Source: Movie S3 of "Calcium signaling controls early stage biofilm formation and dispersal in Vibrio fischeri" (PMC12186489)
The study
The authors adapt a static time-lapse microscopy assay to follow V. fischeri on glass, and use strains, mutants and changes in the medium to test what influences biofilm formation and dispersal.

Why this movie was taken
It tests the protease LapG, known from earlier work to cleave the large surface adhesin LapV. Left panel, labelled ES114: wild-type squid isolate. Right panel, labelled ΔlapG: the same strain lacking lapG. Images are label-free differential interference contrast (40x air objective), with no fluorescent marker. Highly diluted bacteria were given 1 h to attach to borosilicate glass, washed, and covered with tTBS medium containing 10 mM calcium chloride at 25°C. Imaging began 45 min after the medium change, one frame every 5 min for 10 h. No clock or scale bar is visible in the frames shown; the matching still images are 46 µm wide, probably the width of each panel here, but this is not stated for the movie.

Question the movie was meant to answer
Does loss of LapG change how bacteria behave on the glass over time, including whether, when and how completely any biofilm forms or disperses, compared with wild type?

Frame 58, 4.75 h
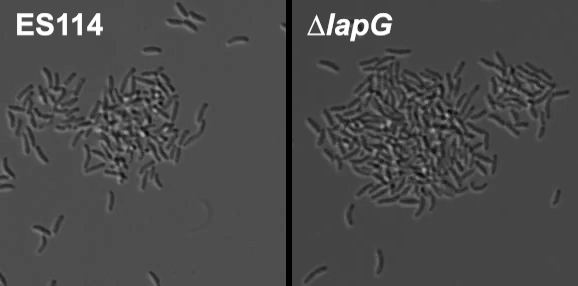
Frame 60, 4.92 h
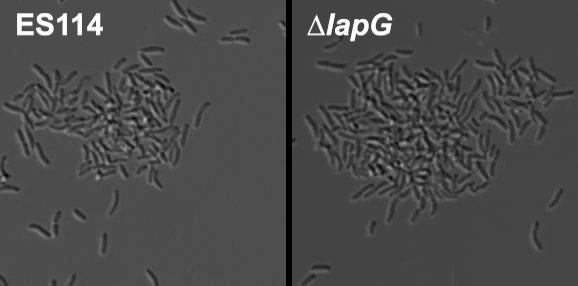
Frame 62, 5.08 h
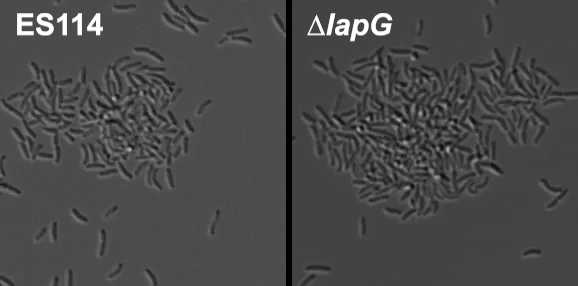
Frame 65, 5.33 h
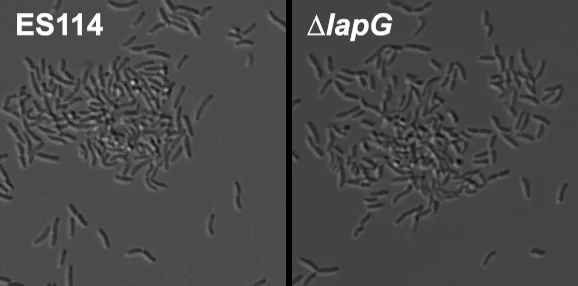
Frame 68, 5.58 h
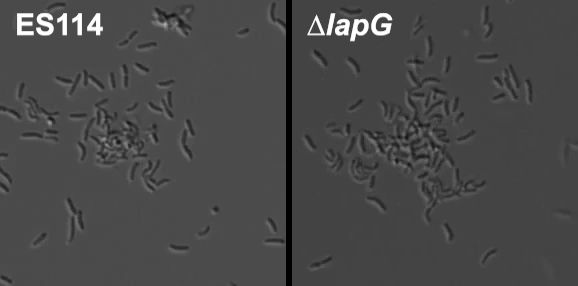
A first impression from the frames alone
ΔlapG and wild-type biofilms of different size release almost together. Frames: the ΔlapG biofilm is dense at 5.25 h and thins by 5.33 h. The smaller wild-type biofilm is dense at 5.33 h and opens by 5.42 h. Within ΔlapG, the main cluster and its much smaller satellite thin in the same five-minute step. Knowledge: LapG is thought to release LapV-held cells. Inference: a LapG-independent release route exists. The trigger looks tied to the shared medium or to elapsed growth rather than to the size of the local colony. Falling oxygen or nutrients are candidates, but neither is measured here.

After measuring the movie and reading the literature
Large and small biofilms start letting go together
Clusters of the squid symbiont Vibrio fischeri on glass begin to fall apart within five minutes of each other with or without the adhesin-cutting enzyme LapG, as the source paper already reports; within a field, small and large clusters often but not always start together (9 of 14 pairs), and the cause was not tested.

What cannot be decided comes first: the cause of release was not measured here, and the test of colony size gave a mixed answer.

In this movie wild-type V. fischeri and a mutant lacking LapG, the protease known to cut the adhesin LapV, grow clusters for five hours and then lose most cells in minutes. The first reader saw this correctly in both panels. The mutant is dense at 5.25 h and thinned at 5.33 h; the smaller wild-type biofilm follows one frame later. Coverage falls by about half in 20 minutes. In each panel the main cluster and the measured satellite lose 10% and 30% in the same frame or one apart. Exposure and focus do not jump. Release is not complete: a third wild-type cluster becomes a raised clump and stays.

An abrupt collapse is seen in all 15 panels of ES114 and its mutants at 10 mM calcium, within a search limited to about 4-6 h. It is late at 20 mM calcium and absent at 40 mM.

That bulk release does not require LapG is well supported, but it is the source paper's headline for this figure, with 15-25 biofilms per strain and two further replicates. The mutant's five-minute lead carries no weight, since it looks slightly later in both replicates. The paper does report more residue in the mutant.

The claim that timing is independent of colony size is weaker than the two panels suggest. Across movies, 9 of 14 small clusters begin to release within one frame of their large neighbour, but five do not, and one never collapses. By the time of 40% loss only 4 of 14 agree, and 10 of 14 small clusters get there first. Onset shows no link with area across 15 panels, though eight wild-type panels alone give -0.51 (p=0.20). A common start with size-dependent emptying fits best; it is an inference.

Shared medium cannot link the two strains, presumably in separate wells. Cells shorten, mostly after release, and area growth does not visibly slow beforehand, which argues against severe starvation but does not exclude oxygen decline. The authors propose a timed fall in CasA-made cyclic-di-GMP, which fits their calcium, EGTA and overexpression results.

Synchronous dispersal by a bulk cue is known in meningococci; in V. cholerae loss of LapG leaves about 55% of biomass.

Conclusion: a true observation, already in the source paper; what is left is an unsettled size question needing many-field tracking.

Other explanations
1. Bulk oxygen or nutrient decline (0.3 as upstream trigger). For: isolated cells shorten from median 2.87 (WT) and 2.58 um (ΔlapG) before collapse to about 1.7 um late. Against: most shortening follows collapse, and area doubles every 67 min (WT) and 79 min (ΔlapG) up to it with no clear slowdown; area also counts spreading and landing cells. Untested directly. 
2. Intrinsic clock from the medium change (0.3): fits shared timing; onset differs between days, which inoculum or growth rate could explain. 
3. Autoinducers: the autoinducer-null strain collapses in 1 of 1 panel, at about 5.3 h, here 30 min after ES114; the paper reports no consistent trend. Another secreted molecule remains open. 
4. Local colony size (0.15 for onset; higher for completeness): 9 of 14 pairs against, 5 of 14 compatible; WT-only correlation -0.51, p=0.20, n=8, leaves room for larger colonies releasing earlier. 
5. Focus, drift or a knock (0.03): panels differ by a frame, focus holds, and 15-25 biofilms per strain agree. 
6. True ΔlapG timing difference: 5 min earlier in the movie, slightly later by eye in both replicates of Fig. S3; no consistent direction.

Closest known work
Nearest: PMC12186489 (source, opened): same LapG-independent coordinated release with n=15-25 biofilms per strain. Left as new: only a partial, mixed within-field size comparison (9 of 14). PMC7768729 (opened): V. cholerae ΔlapG has a short delay and about 55% of biomass left at 16 h, so LapG matters more there. PMC6872173 (opened): parent static assay; V. cholerae disperses at high cell density under autoinducer control. PMC5383330 (opened): meningococcal microcolonies disperse in synchrony over about 20 min from a bulk cue, lactate; it cites oxygen loss for gonococci. Same idea of a common cue; different organism and adhesin. Not opened, openings only: PMC2677461 (P. aeruginosa aggregates disperse on starvation); PMC12369385 (LitR activates the phosphodiesterase pdeV in V. fischeri).

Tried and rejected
Splice or exposure artefact: rejected. Whole-panel peak-finding mis-timed two Movie S6 panels because a second wave of settled cells gave a later peak; a check limits the window to about 4-6 h. Automatic cluster pairs: seeds that are panel-label remnants were set aside by eye (Movie S1 ES114, three in Movie S6, ΔbcsA, Movie S7 ES114 and one in VC), as was main WT, where the satellite was not separated. Of the 14 left, lag at 20% loss was within one frame in 9; the others were -6 (10 mM), -10 (ΔbcsA), -5 and +8 (triple) and +30 frames (VC satellite, which did not collapse). At 40% loss only 4 of 14 were within one frame. Several large territories also include label remnants. Growth slowdown before collapse: not found. Not opened: Movies S5 and S8. A search for the primary gonococcal oxygen paper did not return it.

